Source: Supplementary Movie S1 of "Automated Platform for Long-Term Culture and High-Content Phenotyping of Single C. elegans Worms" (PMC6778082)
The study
The authors build a transparent silicone (PDMS) microfluidic chip on glass for culturing and imaging single C. elegans. It has eight lanes of six growth chambers; each chamber has rows of parallel filter structures and one wing-shaped embryo pocket among the filters on its media inlet side. Embryos are wild type (N2), obtained by bleaching gravid adults.

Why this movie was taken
It is a technical demonstration of the embryo-loading step, at one pocket. Loading uses a flow of S-medium (a buffer; 625 nL/s) followed by a short, stronger flow pulse (6 to 30 µL/s). It is a single brightfield, greyscale view with no fluorescent marker; the study used a 10x objective. The supplement calls it a real-time video, but the frame interval is not stated and no clock is printed. Scale bar 80 µm. The frames do not label which side of the pocket is the chamber. No drug treatment is mentioned for this step.

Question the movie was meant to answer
How do an embryo and the flexible pocket walls behave when the flow is changed?

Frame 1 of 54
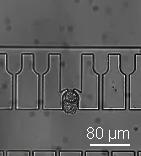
A single wild-type C. elegans embryo sits in the pocket, about 50 µm long and 33 µm wide, a normal size for this species. Its chitin-reinforced eggshell and inner permeability barrier normally let embryos survive the bleaching that dissolves their mothers, and should also help this one withstand flow and squeezing. Yolk granules and other refractile contents probably give its coarse texture. The interior looks like two masses, one behind the other, which could be cells or a folded body, but the resolution does not allow staging.

The embryo cannot swim, so its position depends on the drag of the medium and the contact forces from the PDMS. The neighbouring filter slits, roughly 7 µm wide, pass fluid but would stop an embryo. At the pocket, two thin curved wings leave a gap of about 12 µm, also too narrow for the embryo unless they bend. The experiment asks whether changing the flow can deflect these wings and move the embryo, and whether the walls then recover and hold it.

For now the embryo is lodged lengthwise, one end against the wings, its flanks against the side walls, and the other end protruding about 9 µm beyond the filter row. One frame cannot reveal the flow direction or whether the wings are already under load.

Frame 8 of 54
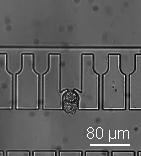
The embryo stays in balance in the pocket: whatever the medium exerts on it is matched by contact with the wings and side walls. Its inner end remains under the wing tips, its outer end still projects past the filter row, and the gap between the wings neither opens nor closes. This fits a steady loading flow too weak to bend the PDMS, but nearly still medium would look the same, since nothing drifting in the fluid reveals its speed or direction.

The eggshell keeps its outline, so there is no sign of progressive squeezing. The two inner masses also keep their places, and the embryo shows no clear twitching or rolling. That would suit a stage before muscle activity begins, but such a short sequence could simply fall between movements. Slight changes in the grain of the protruding end are within frame-to-frame flicker and do not show cell movement.

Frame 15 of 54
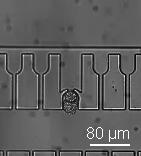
The embryo remains wedged in the pocket and the system is still in mechanical balance. Its inner end stays under the wings, its outer end protrudes as far as before, and neither the wing gap nor the eggshell outline changes. Whatever load the medium applies has therefore not reached what is needed to bend the PDMS wings enough for a roughly 33 µm wide embryo to pass. The lack of slow creep also suggests an elastic, settled contact rather than an embryo gradually working its way through, although flow could equally be close to zero.

The two inner masses keep their arrangement, and no twitch or division is seen. If the clip really is in real time, that says little about stage or viability, because early C. elegans cleavages are typically many minutes apart and even a muscle-bearing embryo could pause this long.

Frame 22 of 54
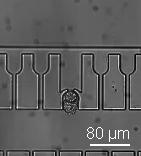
The embryo is still held in static balance, and nothing in the system visibly changed over this interval. Its inner end stays under the wing tips, the wing gap and the outward projection keep their size, and the neighbouring filter posts do not bend. No pulse strong enough to move the embryo or deform the PDMS has therefore acted yet. The persistent hold fits a loading flow pressing the embryo against the wings, but friction between the eggshell and the side walls could also keep it in place with little or no flow.

The eggshell's outline and the boundary between the two inner masses also persist, so the embryo shows neither progressive deformation nor a clear body movement. Small differences in its grain are within the flicker between frames. This stretch is best read as a stable baseline against which any later deflection of the wings can be judged.

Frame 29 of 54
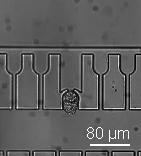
The embryo stays locked in the pocket and the system did not visibly change. Its inner end still rests beneath the wing tips, its outer end still projects beyond the filter row, and the wings and neighbouring posts keep their shape. Past the midpoint of the clip, then, no flow change strong enough to bend the PDMS or shift the embryo has become visible.

The embryo nearly fills the width of the pocket, so any medium still flowing probably passes mostly through the open filter slits on either side, with only a little leaking around the eggshell. That diversion would leave pressure across the embryo, rather than fast flow past it, as the main load, but nothing here measures either one. The finer grain in the embryo's outer half differs slightly from before, yet its outline and two-part interior persist, so this is within image flicker and does not show twitching or cell division.

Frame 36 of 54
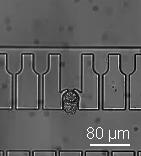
The embryo and the pocket remain in static balance: its inner end stays beneath the wing tips, the outer end protrudes as far as before, and the wing gap and flanking walls do not visibly move. Two thirds of the way through the clip, no visible response to a changed flow has occurred, so the question of how the wings yield and recover is still open. An unchanged load is the simplest explanation, but a modest change in flow could also be absorbed by wall contact and friction without visible movement.

Inside the eggshell, the division between the two masses looks somewhat crisper than before, and the grain of the outer half differs. The masses have not clearly changed position and the eggshell keeps its outline, so this is better put down to compression and focus than to a new cell boundary or a twitch.

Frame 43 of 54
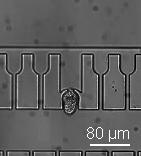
The embryo has begun to respond. Its texture first shifts at about frame 40, and by frame 43 its inner end has pushed roughly 4 µm into the gap between the wings. Rising flow probably increases the pressure across the embryo, which plugs most of the pocket, and presses it against the wings. The wings themselves have not measurably moved or parted, and the filter posts stay put, so the embryo is yielding first and a stage shift is unlikely.

The outer end has not drawn in and now shows a smooth, complete oval outline, so the eggshell looks intact. The embryo has probably rolled or tilted into better focus, though slight squeezing could also lengthen it. The boundary between the two inner masses weakens but does not vanish: a dark band seems to travel about 6 µm toward the wings, somewhat farther than the inner end and unlike the stationary outer end. Soft contents pushed forward inside the shell would give this, as would a tilt that changes which part is in focus, so whether the masses are cells or a folded body stays open. A muscle twitch could shift the contents too, but is not needed to explain an advance into the gap.

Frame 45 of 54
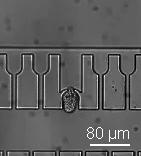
The embryo is now being driven through the wings: its whole body advances about 4 µm over two frames, and its leading end squeezes into the gap as a narrow, rounded nose. This time the outer end follows, so that only about 6 µm still projects beyond the filter row. Both ends moving together favours a pressure push over a muscle twitch or mere stretching, and fits the onset of the stronger flow pulse, although the flow itself is not visible.

The wings open only slightly, so much of the deformation is at present in the embryo. The nose is far narrower than the body behind it, which suggests that the eggshell bends while the soft cells and fluid inside shift forward. The outline stays continuous and no contents visibly leak, but this cannot establish that the permeability barrier is unharmed. The inner grain changes from frame to frame, probably through squeezing and focus, so it gives no developmental information.

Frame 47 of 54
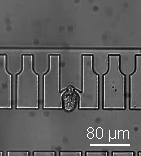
The embryo keeps advancing, and it still does most of the yielding. Both ends move forward by about 3 µm, leaving roughly 4–5 µm beyond the filter row, so the body travels as a whole with no measurable further lengthening. Its leading end now makes a pointed peak between the wings. The wings do not swing forward with it: the visible parts of both flaps hold their place to within a fraction of a micrometre along the direction of travel, and shift outward by only about 1–2 µm, much of it shared with their roots. The peak is therefore chiefly the embryo's own deformed front, although its outline merges with the extreme wing tips.

The surrounding PDMS has begun to change as well. Filter posts on both sides of the pocket are about 1–2 µm narrower than at the start, and the slits between them correspondingly wider. Rising pressure in the channels probably lifts the soft roof and stretches the posts, which would make this the first sign of the stronger pulse that does not depend on the embryo, though a small change of focus could contribute. A strip of clear medium has also opened along one flank of the embryo's outer half, so the embryo no longer fills the pocket's full width and some flow could leak past it. No contents visibly leak, but survival cannot be judged from this.

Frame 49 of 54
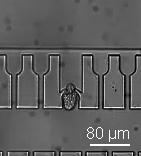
The embryo's leading end has broken out between the wings and now bulges beyond them as a rounded lobe about 16–18 µm wide, joined to the broader body still behind. The wing tips press on its sides like a collar. They have parted only a little, to roughly 16 µm from about 12 µm at rest, so the neck is about half the pocket's width and the embryo, rather than the PDMS, takes up most of the mismatch. One tip is partly hidden by the embryo, which leaves some uncertainty.

Both ends advance about 3 µm, so the embryo moves as a whole, and only about 2 µm still projects beyond the filter row. The pressure of the pulse probably keeps pushing it: the filter posts continue to narrow, which fits a channel under rising pressure. The eggshell flexes at the constriction and the soft contents probably flow forward through it. The dark band that earlier marked the boundary between the two inner masses has travelled forward and now lies just behind the wings, at the base of the lobe, so the lobe may be the former inner mass, although the band could also be the edge of the constriction. The lobe looks less granular than the body; yolk granules may lag behind, but focus and overlap with the wings could also explain it. The outline stays closed, with no visible leak.

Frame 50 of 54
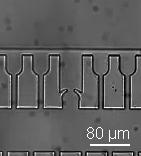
The embryo has left the pocket, most likely by snapping forward through the wings. Over the preceding frames it crept only a few micrometres at a time, but within this single interval it disappears from the whole field, which would need at least about 200 µm of travel in the direction it was moving. Such a jump fits a threshold: once its widest part passes the wing tips, the wings and the recoiling eggshell no longer hold it back and may even push it onward, and the pulse sweeps it away. The exit itself falls between frames. In another movie from this study, where the wing side of the pocket opens into the growth chamber, an embryo also vanishes from its pocket within one interval, and a faint, embryo-sized blur appears that frame more than 1 mm away in the chamber. A forward exit into the chamber is therefore the best reading here.

The wings already stand about 13–14 µm apart, close to the original gap. They were only slightly open while still gripping the embryo, so any wide opening for its full girth, and the recoil from it, happened unseen; their final position shows that such bending was largely elastic. That gap should again be too narrow for an embryo to return easily. No shell fragments or spilled contents remain, which argues against bursting there, but the embryo's survival is untested.

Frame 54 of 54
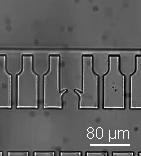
The empty pocket holds its shape to the end of the clip, but the device is not fully at rest. The PDMS wings keep a gap of about 13–14 µm, slightly more than the roughly 12 µm at the start, with no further clear movement. The filter posts, in contrast, remain narrowed and tighten very slightly further, ending about 5–6% narrower than at the start, while the slits have widened from about 7.5 to 9 µm. Channel pressure is therefore probably still raised after the embryo has gone, although a change of focus could add to the effect, and the small extra gap between the wings partly reflects their roots moving apart with the shrinking posts.

If flow is indeed still strong, it does not visibly bend the empty wings, which suggests that the embryo itself, by plugging the pocket, turned the fluid pressure into a force on them. No embryo drifts back into view. The movie thus supports a threshold mechanism: the embryo stays lodged, then deforms against wings that give only slightly as the load probably rises, and is released abruptly. One-way retention is likely from the gap size but was not tested with reversed flow, and this embryo's destination and later development remain unseen.

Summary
A C. elegans embryo can be held by flexible PDMS wings until the load on it rises enough to squeeze it through. From frame 1 to about 39, the wild-type embryo, about 50 by 33 µm, sits in static balance behind a wing gap of about 12 µm. Its contents start to shift at about frame 40, and by frame 43 its inner end enters the gap. From 43 to 49 the whole embryo creeps forward by roughly 1–2 µm per frame and its front narrows, while the wings barely move. By 49 a lobe 16–18 µm wide bulges between wings parted to only about 16 µm. By 50 the embryo is gone, most likely snapped forward into the chamber, and the wings stand 13–14 µm apart. The frame interval is unknown, so these steps cannot be given in seconds.

The filter posts narrow too, beginning at about frames 43–44: by 1–2 µm at 47 and by about 5–6% at 54, as the slits widen from about 7.5 to 9 µm. Rising channel pressure probably lifts the roof and stretches them, although refocusing could contribute. Similar narrowing appears in another movie from this study when an embryo is pushed through.

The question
The movie answers this partly. The embryo is stable until about frame 39, enters the gap by 43, is squeezed at 43–49 and is gone by 50. While the two can be seen together, the embryo deforms far more than the wings, which shift outward by about 2 µm each and not measurably forward. Any wide opening, for the embryo's full girth, falls between frames 49 and 50. The wings end near their original position, so that bending was largely elastic.

The link to flow is indirect, because flow is neither visible nor measured. The narrowing posts support a pressure rise that starts as the embryo advances. They remain narrow at 54, so pressure is probably still raised, yet the empty wings stay nearly closed, which suggests that the plugging embryo transmits the force. Neither reversed flow nor repeat embryos are shown in this clip; the other movie shows a comparable sudden release toward the chamber.

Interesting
First, the eggshell tolerates a strong local squeeze, to about half the pocket's 33 µm width, without a visible leak. Bleaching makes this less obvious: in indentation tests, even two minutes of bleach lowered the force needed to puncture the shell almost threefold (PMC7196560). The deformation is fairly certain, but an unharmed embryo is only a guess. Dye exclusion would test the permeability barrier, and hatching and division timing, compared with unsqueezed siblings, would test development.

Second, the dark boundary between the two inner masses does not simply disappear as the embryo starts to move. It seems to travel about 16 µm toward the wings by frame 49, while the outer end moves only about 9 µm. Contents displaced forward within the shell could explain this, but so could a roll or tilt, or a shadow of the constriction. My confidence is low. Embryos with labelled membranes and nuclei, imaged in several focal planes during the pulse, would separate these.

Third, the lobe beyond the wings at 49 looks less granular than the body behind. Yolk granules might lag while clearer cytoplasm or fluid flows through the constriction, but overlap with the wings and focus are equally plausible. Tracking labelled yolk (VIT-2::GFP) with fast imaging, in early and late embryos, would test this and whether stage alters the flow of contents.

